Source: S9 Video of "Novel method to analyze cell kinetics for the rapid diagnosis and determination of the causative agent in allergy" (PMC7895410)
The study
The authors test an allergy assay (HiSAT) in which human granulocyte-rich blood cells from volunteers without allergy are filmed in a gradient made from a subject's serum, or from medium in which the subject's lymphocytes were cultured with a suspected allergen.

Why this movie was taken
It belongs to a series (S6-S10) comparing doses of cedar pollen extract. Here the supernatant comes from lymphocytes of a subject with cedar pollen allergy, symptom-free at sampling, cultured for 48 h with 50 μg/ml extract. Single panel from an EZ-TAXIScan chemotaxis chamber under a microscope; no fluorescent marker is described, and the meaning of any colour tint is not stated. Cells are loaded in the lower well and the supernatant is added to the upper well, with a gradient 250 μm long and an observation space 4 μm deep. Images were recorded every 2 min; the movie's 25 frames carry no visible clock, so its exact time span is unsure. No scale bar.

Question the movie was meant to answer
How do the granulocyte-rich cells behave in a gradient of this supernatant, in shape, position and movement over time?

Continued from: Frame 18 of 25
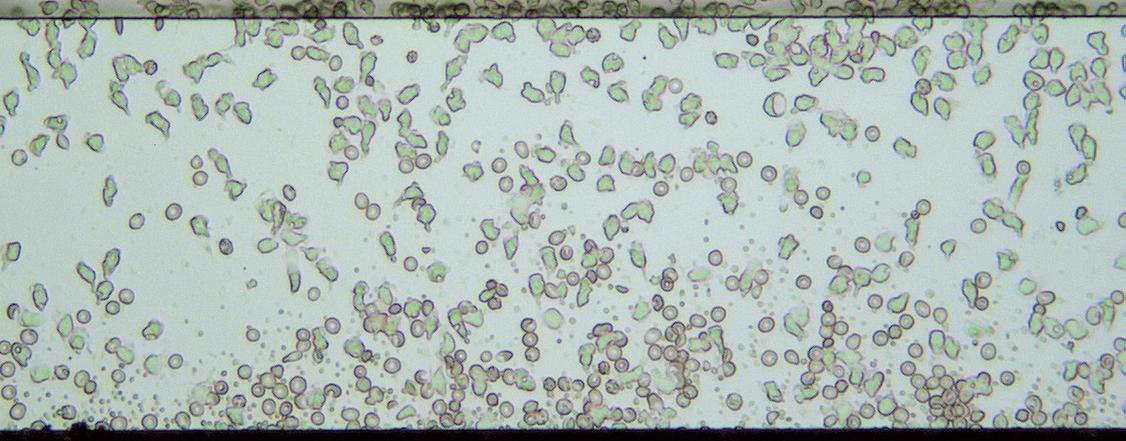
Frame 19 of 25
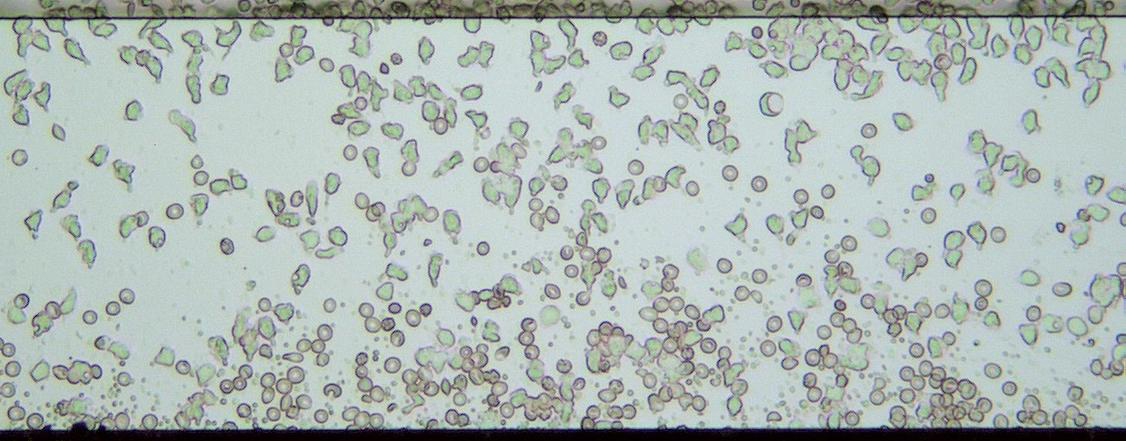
The granulocytes are still climbing, and the red cell I described as a crescent pinched between two of them has now sprung back to round in almost the same place. The two migrants have moved on, so elastic recoil after release fits better than damage or carriage. Below it, another round cell that was free is now flanked by granulocytes, barely displaced.

Contact can also push passive cells in opposite directions: near the source, a pale round cell has shifted about 10 μm toward the loading well while a small dark neighbour moved about 8 μm, partly toward the source. Bulk flow would not do that; granulocytes squeezing past in the shallow slit probably did.

The row of migrants beside the crescent has advanced roughly 20 μm (about 10 μm/min at 2 min per frame, tentatively matched). Several cells behind it taper toward the loading well, so front-rear polarity persists. Irregular cells remain in the loading crowd, and granulocytes still queue at the source.

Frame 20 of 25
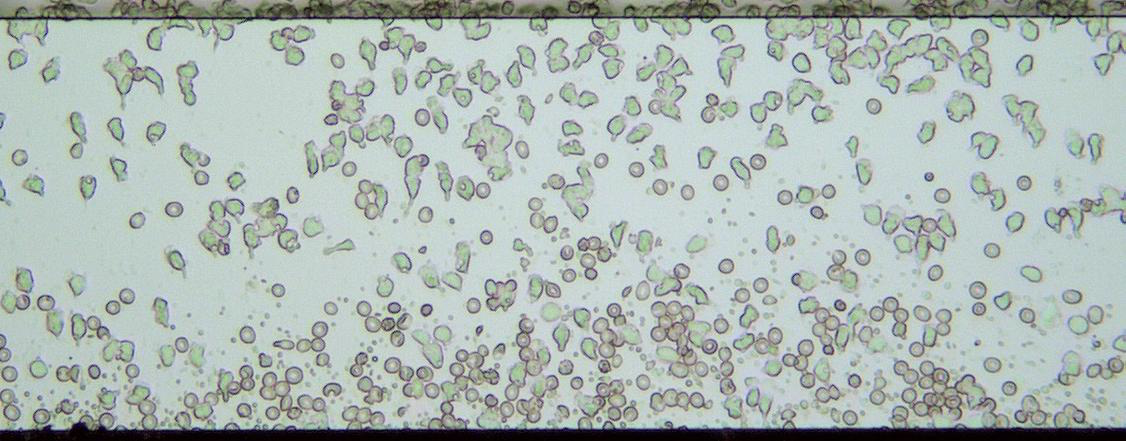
The granulocytes are still crawling toward the supernatant, and their traffic is rearranging red cells locally rather than sweeping them along. In mid-channel, three round cells that lay partly stacked have separated into a curved file in nearly the same place, with a granulocyte pressed along one side. Its passage probably slid the discs apart, which the 4 μm slit leaves little room to resist. A neighbouring round cell, half covered by migrants before, is exposed and round again, while another is newly distorted against a tailed granulocyte.

One narrow-tailed migrant has advanced about 24 μm (12 μm/min at 2 min per frame, if matched correctly). An oblique cell trails an unusually long, thin rear, suggesting slow adhesion release or incomplete myosin-driven retraction.

Nearby, several granulocytes now form a broad patch around a dark, squeezed body, probably a trapped red cell. One round cell has shifted about 10 μm toward the loading well and another slightly toward the source, again unlike uniform flow. Irregular cells remain at the loading edge.

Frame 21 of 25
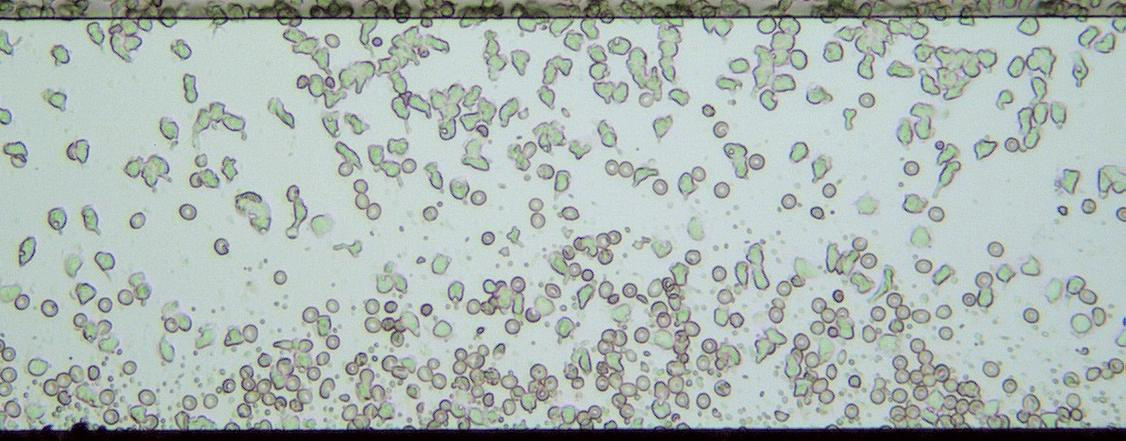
The granulocytes are still crawling past red cells, and this interval catches both release and renewed squeezing. A dark, distorted red cell beneath a granulocyte cluster is now nearly round in almost the same place, with a small notch left, after the migrants moved off; the notch fits incomplete elastic recoil. Nearby, another dark body is stretched into a crescent over a granulocyte, probably a red cell bent by its advancing front.

One migrant presses against a round cell that has scarcely moved, and it trails a narrow neck ending in a pale, smooth bulb. A granulocyte just behind this place carried a similar bubble one frame ago, so the bulb is probably a vacuole or bleb held at the cell's rear rather than a separate small cell. Other tails end in small knobs, perhaps uropods whose adhesions release slowly while the front keeps advancing.

A lone tailed granulocyte has left its open patch, and the nearest plausible matches imply over 20 μm/min at 2 min per frame. My recent slower estimates may therefore reflect mismatches rather than slowing. A pale, spread neighbour barely moved, so motility varies. Irregular cells still enter from the loading edge.

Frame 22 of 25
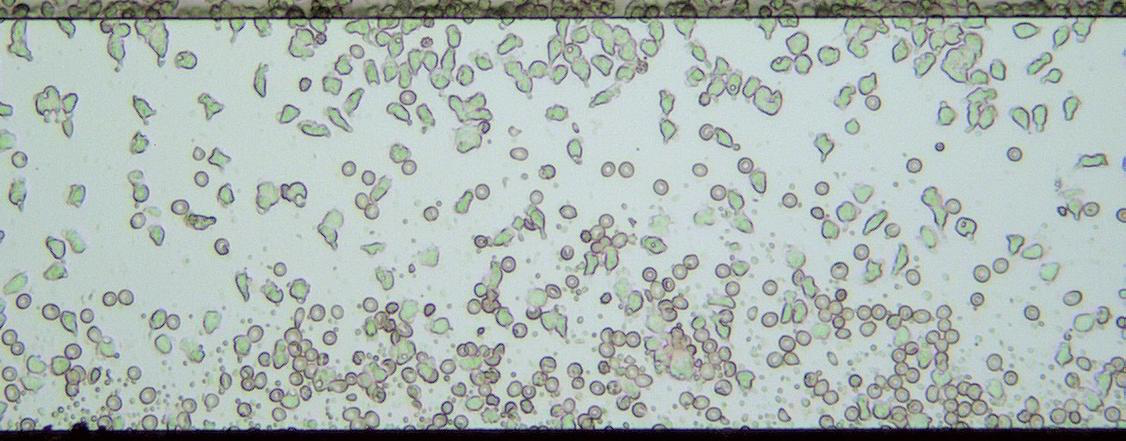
Most granulocytes are still heading up the gradient, and one appears to have forced its way between two touching red cells. In mid-channel, the upper cell has shifted about 4–5 μm toward the source and stayed round, while its partner is probably the dark crescent now pressed against a migrant with a long, narrow tail. Protrusive force at the actin front could wedge the pair apart, with the thin rear following through the gap.

One granulocyte is not climbing. It stands out by dark, granular contents, perhaps ingested material or coarse eosinophil granules; a similar cell, probably the same one, had hardly advanced in mid-channel over the last several frames. It has now moved mostly sideways and slightly back toward the loading well, roughly 30 μm if matched correctly.

Not every bent red cell has recovered: the dark crescent from the last frame remains tightly curled in nearly the same place, now against a broad, pale granulocyte patch, so continued contact may be holding it bent.

The upper mid-channel has thinned as granulocytes collect near the source, many still tapering toward the loading well. A few irregular cells remain among the round ones there, so the tail of the response continues, though the attractant remains unidentified.

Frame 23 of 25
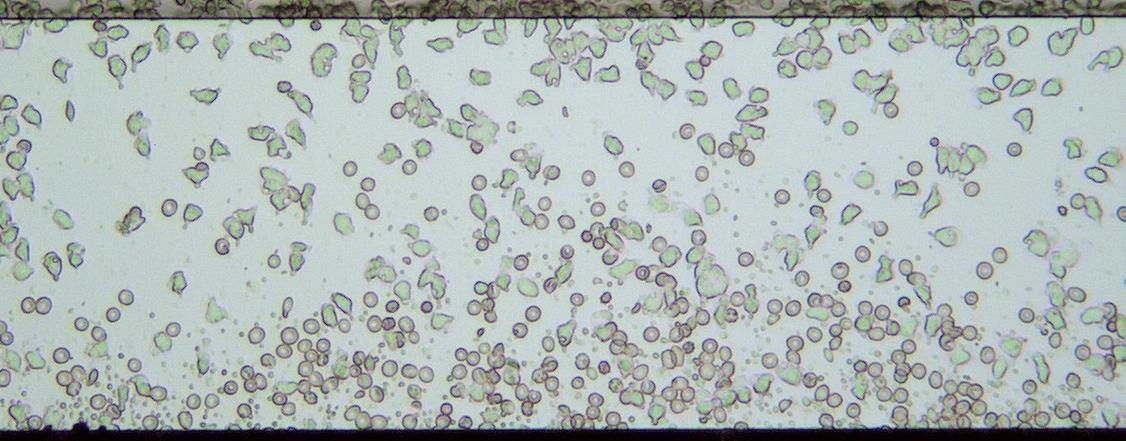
Most granulocytes are still crawling toward the supernatant, and their passage has opened a gap between two touching red cells. In mid-channel, one of the pair has moved about 12 μm sideways while its partner stayed put, and an oval granulocyte now lies just ahead of the gap. It probably wedged them apart, though its approach was not seen.

The granulocyte with dark, granular contents has crossed open space sideways, about 44 μm in this interval, with no progress up the gradient. At roughly 22 μm/min at 2 min per frame it is as fast as the climbers, so its motor works; what has failed or changed is its steering.

An elongated granulocyte has slipped past a nearby red-cell group, probably advancing about 20 μm (10 μm/min, tentatively matched), and left the adjacent pair in place. Closer to the source, another red cell moved about 10 μm toward the loading well beside a newly formed granulocyte cluster, which fits contact forces rather than flow.

A red cell curled tightly against a rounded granulocyte one frame ago has opened into a paler oval, still pinched between granulocytes, suggesting partial elastic recovery before full release. Tapered rears persist on many migrants, and a few irregular cells still lie among the loading crowd.

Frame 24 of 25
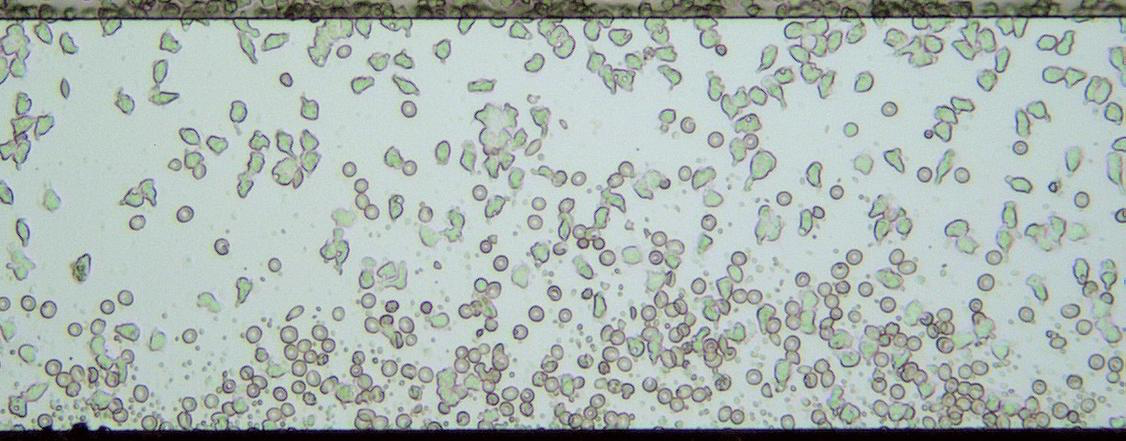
Most granulocytes are still climbing toward the supernatant, and several have converged around a red cell. In mid-channel, a broad granulocyte patch has been joined by others, some tapering toward the loading well. The red cell beneath it is now probably the dark arc pinched among them, about 10 μm to the side. Crowding or LTB4 relay could gather them.

The granulocyte with dark, granular contents is now travelling the wrong way: it has moved about 40 μm, of which about 28 μm is back toward the loading well. Red cells near its path have not drifted with it, so this is active crawling. Human neutrophils can migrate away from a source in other devices (PMC8653704), but this cell's type is not certain.

Beside the patch, a broad-fronted granulocyte with a tail has advanced about 26 μm (13 μm/min at 2 min per frame), so the actin-myosin cycle remains vigorous late on. It left behind a pale red cell, now narrower, tilted and shifted about 10 μm.

The oval red cell lower in the channel, pinched between granulocytes one frame ago, is round again in place now that one neighbour has moved off, as elastic recoil predicts. Irregular cells remain in the loading crowd.

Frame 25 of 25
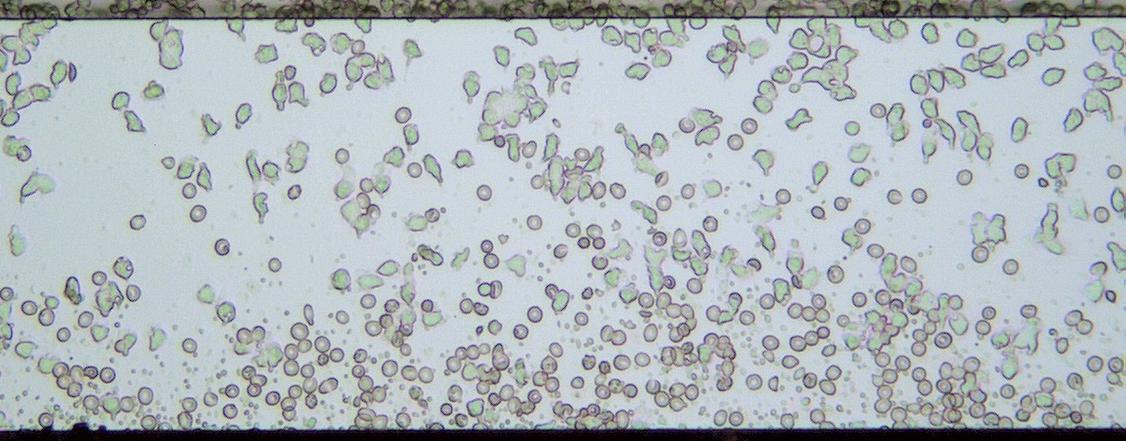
Most granulocytes are still climbing when the movie ends, so the attracting activity has not visibly run out. The exception, the granulocyte with dark, granular contents, has gone a further 18 μm toward the loading well, where red cells and other granulocytes crowd. In mid-channel, several migrants have packed around a squeezed dark red cell, and at least two tentatively matched red cells nearby have separated and shifted about 10 μm toward the loading well. Nearer the source, two granulocytes now occupy the space beside a red cell displaced about 12 μm sideways, again contact rather than flow.

Tapered rears and irregular cells still among the loading crowd show persistent polarity and a thin, prolonged recruitment. Together, the cells' early shape change and sustained heading to the source side make chemotaxis the best explanation. Lymphocyte products are the likelier cause: in the same series, far fewer cells cross without pollen extract, and supernatant from a non-allergic subject's lymphocytes given the same extract dose draws many granulocytes in but lets few past halfway. Carried-over extract alone therefore seems insufficient, though each condition is a single movie and the attractant is unidentified.

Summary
Granulocytes from a non-allergic donor act as living sensors: attractant receptors bias actin protrusion toward the source while myosin retracts the rear. Times assume 2 min per frame. At 0 min (frame 1) almost none were in the channel, and the round cells scattered there were probably red cells. By 6 min (frame 4) many granulocytes had flattened, polarised and reached about halfway. The first reached the source edge at 12–14 min (frames 7–8), at roughly 20 μm/min. By 18 min (frame 10) nearly half of the granulocyte area lay in the source half, and by 28 min (frame 15) they crowded at and beyond the source edge. Sparser recruits kept entering until the end at about 48 min (frame 25), with tentatively matched speeds mostly of 10–20 μm/min. Many tails kept pointing toward the loading well. Red cells largely stayed in place (early steps under 1 μm, no common drift), bent or pushed locally, which argues against bulk flow. A few granulocytes appear to have engulfed red cells and stalled (frames 13–19), and one dark, granular granulocyte turned back (frames 22–25). The attractant is unidentified; lymphocyte products are plausible.

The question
The movie clearly answers how the cells behave. Granulocytes change from round to flattened and tailed (frames 1–4), cross as a wave with a sustained heading (frames 4–10), collect at and beyond the source edge (frames 8–25), and are followed by prolonged, thinning recruitment (frames 11–25). Stationary red cells show this is active crawling.

Why they do so needs the other movies of the series. At frame 10, the granulocyte area past halfway is about 4% of this movie's value with no extract, 6% at 0.5 and 71% at 5 μg/ml, so recruitment rises with dose; tailed cells also crawl without extract, so some baseline motility or attraction exists. With a non-allergic subject's lymphocytes and the same 50 μg/ml, the value is about 11%, which makes carried-over extract alone an unlikely cause. Each condition is one movie with its own cell loading, and in the non-allergic movie many granulocytes hold round bodies and round up, which could itself stop them. Allergy specificity is therefore suggested, not proven, and persistent crawling from a crowd is not excluded as a contributor.

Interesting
1. Near the source, dark bodies sit in clear rings inside granulocytes, pale vacuoles about 10 μm wide appear where such bodies were, and one vacuole-bearing cell moves only a few micrometres from frame 14 to 19, rounding up (frames 13–19). This looks like red-cell engulfment that halts migration, perhaps through complement or antibody on the red cells. Confidence is moderate for engulfment, lower for the cause. Membrane-dyed red cells and blocking CR1 or Fc receptors would test it.

2. Granulocytes squeeze past red cells, some of which bend into crescents and later look round again in place (frames 15–19). This could reveal the force of the actin front and red-cell elasticity. I am fairly confident of deformation, less so of each match. Faster imaging with stiffened red cells would test it.

3. A granulocyte with dark, granular contents climbs, lingers in mid-channel, then moves sideways and about 45 μm back toward the loading well (frames 22–25). It could be an eosinophil, a loaded phagocyte or a reverse-migrating neutrophil. Confidence is good for the reversal, low for identity; staining eosinophils would help.

4. Granulocytes gather into touching patches in mid-channel, some around a squeezed red cell (frames 20, 24, 25). This could be LTB4 relay or a traffic jam. Confidence in relay is low; blocking BLT1 would separate these.

5. Red cells change from dark, textured and about 7 μm wide to pale-centred rings about 8 μm wide, gradually over frames 6–19. Crenated cells recovering their disc shape would explain it. Brightening also occurs in the no-extract movie, within one to three frames, so migrants are not needed. Red cells 50–100 μm from the loading edge rise about threefold here but only about 1.5-fold there, so migrants may push them inward; confidence is low.

